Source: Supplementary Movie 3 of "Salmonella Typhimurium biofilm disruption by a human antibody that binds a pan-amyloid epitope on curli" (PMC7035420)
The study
The authors grow Salmonella Typhimurium biofilms, whose matrix is rich in curli amyloid fibres (main subunit CsgA), with or without antibodies, and examine biofilm structure by confocal microscopy.

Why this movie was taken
It is part of a bead assay of biofilm structure, with companion movies for other conditions. Here the biofilm was grown for 72 h on a glass coverslip, with rabbit anti-CsgA serum. Red-fluorescent 1 µm beads (Crimson FluoSpheres, red) were put on top for 10 min, and excess beads were gently washed off. Bacteria were stained with Syto9 (green), but no green bacterial layer is evident in the first and last frames; the green lines there are a drawn 3D box with axis ticks. Single panel, 3D view of confocal data, 63x objective, 9 frames. The paper says beads were followed over 20 min; the frame interval is not given and no clock is printed. The supplement's description also mentions an untreated biofilm, but only one panel is shown; the treatment is taken from file order and description.

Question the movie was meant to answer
Where are the beads in this biofilm, and do they change position over time, and if so in which directions?

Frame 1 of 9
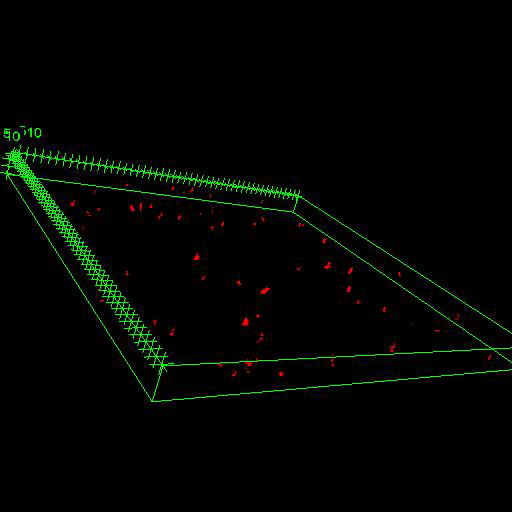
Salmonella Typhimurium in a biofilm live embedded in a matrix they secrete. Curli fibres, amyloid polymers of CsgA, are known from other work to bind cells to one another and, with cellulose and extracellular DNA, to stiffen the community into a mesh. This biofilm grew for 72 h with anti-CsgA serum, so antibodies could bind curli while the fibres were being laid down, probably disturbing how they assemble or pack.

The beads test the result mechanically. At 1 µm they are about as wide as a bacterium: a tight matrix should hold them at its surface or in place, whereas a loose one should let them sink in or wander. A free bead of this size in water would diffuse and settle by tens of micrometres in 20 min, so staying put would itself imply restraint.

At this first time point, beads that survived washing lie scattered across the whole field, mostly as isolated spots with a few larger ones that are probably small clusters. They show no single site of accumulation. The bacterial stain shows no visible layer, so the biofilm's surface cannot be located, and this oblique view alone cannot tell whether beads rest on top or lie within the matrix. Movement cannot yet be judged.

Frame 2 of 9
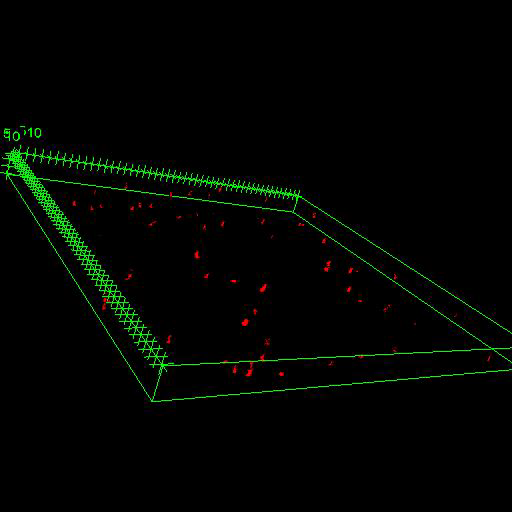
The matrix seems to hold its beads unevenly: some stay anchored while others give or wander. Several single beads and small clusters, especially in the right half of the field, keep almost the same position. Beads in the middle shift slightly, and neighbours move in different directions, so stage drift or a sliding biofilm would not explain it. Independent jostling fits better, probably thermal motion of beads in loose or weakly bound patches of curli mesh, with firmer patches pinning the others.

Near the left edge, two neighbouring beads give way to one at a slightly different place, and a few faint beads appear or vanish elsewhere. Those beads may have moved farther, detached or crossed the imaged depth, but identity is uncertain across one interval. Most recognisable beads move only a short way, which suggests restraint rather than free diffusion. No shared direction emerges, and sideways and vertical shifts cannot be separated in this oblique view.

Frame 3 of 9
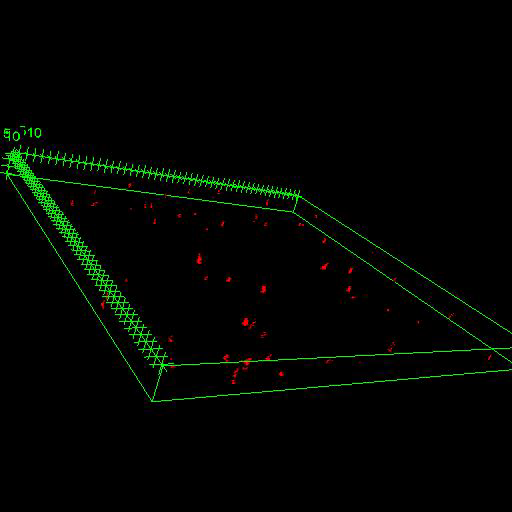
The biofilm still holds its beads with two kinds of grip. One set has now kept the same place over two intervals: the large central cluster, the pair in the right-centre and a single bead near the front edge. Lasting contacts with matrix, cells or glass probably pin these beads, and their stability again argues against stage drift.

Other beads shift by roughly a bead width to several, in no shared direction. One bead in the upper centre moves toward the front, while another nearby moves sideways. A small bead behind the central cluster is gone from its spot, and a streaked one now lies beside the cluster, possibly the same bead. The group near the front edge has rearranged, its spots now more spread out. Several moving beads look streaked, probably because they moved while being scanned.

This fits thermal wandering in loose or weakly binding patches, though residual fluid flow could contribute. Nothing yet shows net sinking, and depth remains unresolved.

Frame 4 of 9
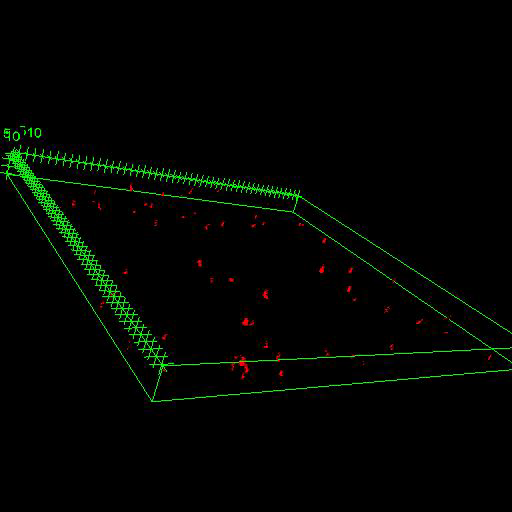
The biofilm keeps its mobile beads on a short leash: they jostle but mostly stay in their own neighbourhoods. The front-edge group that had spread out is gathered again into a tight patch, though individual identities there are unsure. The streaked bead still lies beside the central cluster, so it is probably loosely held there rather than passing by. Reversible rearrangement like this suits beads confined in soft or weakly binding pockets better than steady flow. The central cluster, the right-centre pair and the single front bead remain pinned.

Several mid-field beads do shift the same way, a little toward the front, by about a bead width or more. In this oblique view that could be sideways travel, descent into the matrix, or both. A bead near the left side moves the opposite way and others shift sideways, so one interval does not establish sinking. A few beads brighten, possibly from small depth changes, but their height cannot be read.

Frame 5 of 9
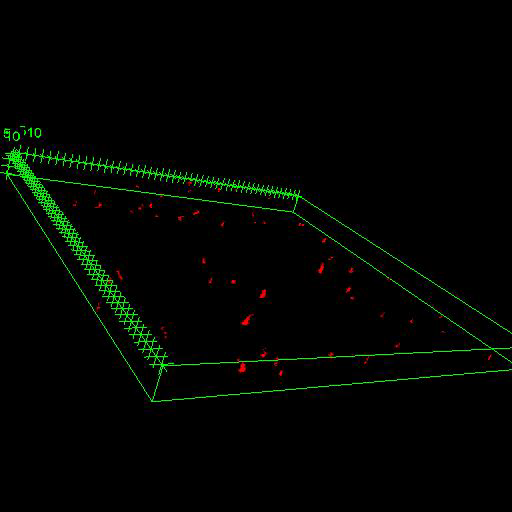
The biofilm keeps both kinds of grip, and the slight frontward trend among its mid-field beads does not persist. One of those beads now steps back and sideways and its neighbours barely move, while a bead in front of the central cluster travels several bead widths toward the front. Beads nearer the right side also shift in opposing directions. That mixture weakens the case for sinking or flow across the whole biofilm and fits local thermal wandering in compliant patches, though a bead-by-bead descent cannot be excluded.

The right-centre pair and single front bead remain fixed. The central cluster holds its place too, but its streaked companion now merges into a tail on the cluster, so that bead probably pivots or jostles while loosely attached.

The front-edge group has become a compact spot with fewer satellites. Its beads may have clumped, detached or changed depth; a weakly bound group could do any of these.

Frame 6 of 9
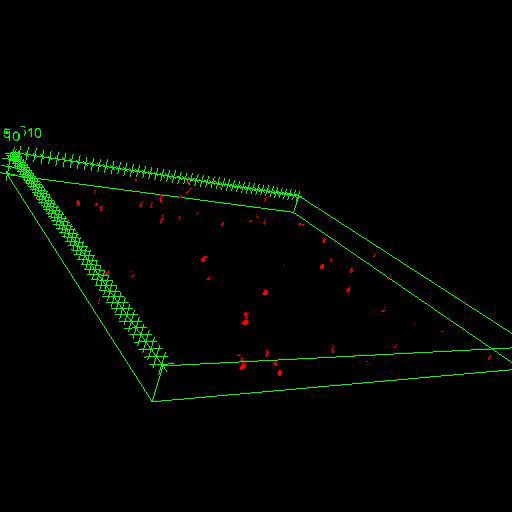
The mobile beads share a direction for the first time, and it is rearward: among those that can be re-identified, about five times as many shift toward the back as toward the front, against the earlier frontward step. The single front bead, the right-centre pair and other pinned beads do not move, so stage drift cannot explain it. A slow movement of fluid or soft matrix, a small common rise, or chance agreement among jostling beads could. The steps are small and reverse earlier ones, which still fits soft tethers or pockets better than progressive sinking.

The central cluster stays anchored while its tail becomes a distinct spot just behind it, supporting the idea of a bead loosely attached and swinging around its contact.

Weaker holds may be failing elsewhere: one mid-field bead and a small group near the left-front edge are no longer visible at their places, and somewhat fewer beads are visible overall, although faint or streaked ones appear near the back and left. The missing beads may have come loose or left the imaged depth. The neighbour behind the missing mid-field bead has brightened, but whether it gained a bead or changed depth is unclear.

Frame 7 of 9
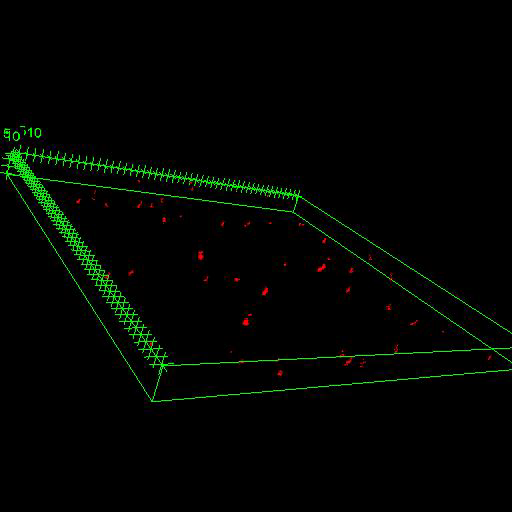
The front-edge group loses its signal almost at once, while firmer attachments nearby survive. Its compact spot and two satellites are gone, leaving only faint signal, yet the pinned single bead beside them has not moved. That contrast points to a local change rather than flow sweeping the whole surface: weak contacts may have failed, or the beads may have shifted out of the imaged depth together. Several spots now sit farther right along the front edge; some may be released beads and others jostling neighbours, but the interval is too long to match them.

Elsewhere a loss is reversed. A bead is again visible left of the centre, within a bead width or so of where the missing mid-field bead last lay, so that bead more likely left the imaged depth and came back than escaped, although a replacement is possible. The right-centre pair and central cluster stay fixed, and the cluster's companion shifts slightly sideways, as a loosely tethered bead would. Most mid-field beads that can be followed move only a bead width or so, in mixed directions, and the rearward bias has gone. None of this shows shared sinking.

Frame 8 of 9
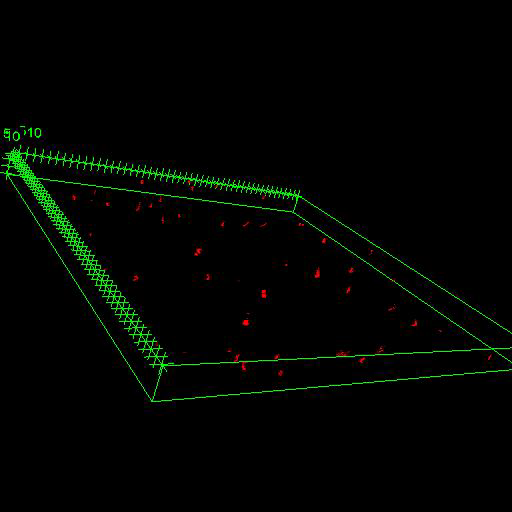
The front-edge group's disappearance now looks unlike a simple release, because several distinct spots are back at and around its former site. The group may only have dimmed or left the imaged depth, although replacement by other beads cannot be excluded. Repeated loss and return fits weak, reversible holding in soft matrix.

The right-centre pair, central cluster and single front bead remain fixed, while the cluster's companion fades almost to nothing, probably by changing depth or coming loose. The mid-field bead that had just reappeared, behind and to the left of the cluster, is also nearly gone again, so it probably moves in and out of the imaged depth.

Nearby beads move only a bead width or a few: two bright ones shift toward the front, another shifts back, and others sideways. Such local disagreement again suits thermal wandering in compliant pockets. The fading could include vertical motion, but its direction is unreadable, so shared sinking remains unsupported.

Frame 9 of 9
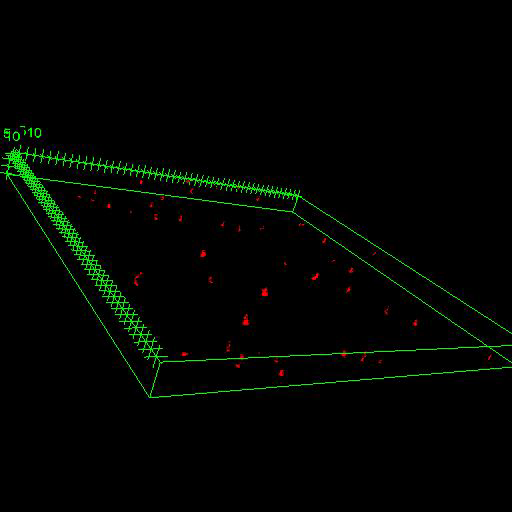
The biofilm ends the series with a few beads firmly held and most of the others loose. The single front bead stays put, and the right-centre pair barely shifts. The central cluster regains a bright companion at its rear, so last interval's fading was more likely a change of depth or orientation than escape.

Two mid-field beads move right and slightly frontward, and the front-edge group rearranges in mixed directions. One bead nearer the right side moves left and frontward for the second interval running and now lies well away from its starting place, so not every bead returns to a fixed pocket. A bead near the left-front corner brightens sharply, probably by changing depth or arriving.

Across the movie, most beads wander over short distances, and somewhat fewer are visible than at the start, through loss, dimming or departure from the imaged depth. That fits a patchy, compliant mesh, perhaps loosened where antibody altered curli packing. In earlier work from bead tests of this kind, curli-containing Salmonella biofilms allowed very little bead movement and mutants lacking curli allowed more (PMC7925071), but only the untreated comparison could assign this to the serum. Several frontward shifts here could include descent, yet no sustained shared sinking emerges, and depth within the biofilm remains unresolved.

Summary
*Salmonella* cells in a biofilm are held together by a secreted matrix in which curli fibres bind cells into a mesh. In a similar bead assay, curli-containing biofilms allowed very little bead movement and curli mutants allowed more (PMC7925071). Here the biofilm grew with anti-CsgA serum, and 1 µm beads probe the mesh. No clock is shown; if nine frames evenly span the paper's 20 min, each interval is about 2.5 min.

Beads are scattered from frame 1 and never gather at one site. About nine of nearly fifty spots hold their place to frame 9, including the right-centre pair, a single front bead and the main body of the central cluster. Most others move. If the field is about 246 µm wide, as in that similar assay, those that can be re-identified typically step 2-3 µm per interval, far less than a free bead would, although larger jumps could not be matched. The cluster's companion appears, shifts, fades and returns (frames 3–9). The front-edge group spreads, compacts, largely disappears by frame 7 and is followed by spots near its site in frames 8–9; whether these are the same beads is unknown. Somewhat fewer spots are visible by the end. This suggests a patchy mix of firm and loose holding, but with no bacterial layer visible, matrix, cells and glass cannot be separated as anchors.

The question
This movie answers partly. Beads are spread laterally throughout the field, but their depth in the biofilm cannot be read because its surface is not visible. Most change position and a minority do not. The pinned beads rule out stage drift as the main cause. Mobile beads move sideways, frontward and rearward, often against their neighbours; only from frame 5 to 6 do most of those that shift go the same way, rearward, and this does not continue. Brightening, fading and disappearance could include vertical movement, but a frontward shift in this oblique view could be sideways travel or descent. No sustained shared sinking is evident. In the companion movies with control antibody and with 3H3, about 85% of spots lie almost where they began at the end, against about a quarter here. That makes this biofilm's beads the most mobile of the three, but intervals are not printed and no untreated panel or control serum is shown, so the serum cannot be proved to be the cause.

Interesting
First, pinned and mobile beads coexist as near neighbours throughout. The matrix may be patchy, or pinned beads may be stuck to bare glass. I am confident of the two behaviours, not of the cause. Tracking beads in z with curli and cell labels would test this.

Second, the central cluster keeps a companion that changes position and brightness, and a mid-field bead vanishes in frame 6, is back in frame 7 and nearly gone in frame 8. They could be beads on flexible tethers, perhaps curli, swinging in and out of the imaged depth, or successive passing beads. Confidence is low to moderate. Fast imaging could measure their confinement, and cellulase, DNase or curli-deficient mutants could identify the tether.

Third, one right-centre bead ends well to the left and frontward of its start, by roughly 25 µm on the same assumed scale, mostly in frames 7–9; its track is continuous, so confidence is moderate. A bead near the back left moves rightward, but a neighbour stays pinned and another returns, so a shared creep there is not supported. Local loosening, slow fluid flow or chance could explain single travelling beads. Shorter intervals, a sealed chamber and mean-squared-displacement analysis would separate drift from diffusion.

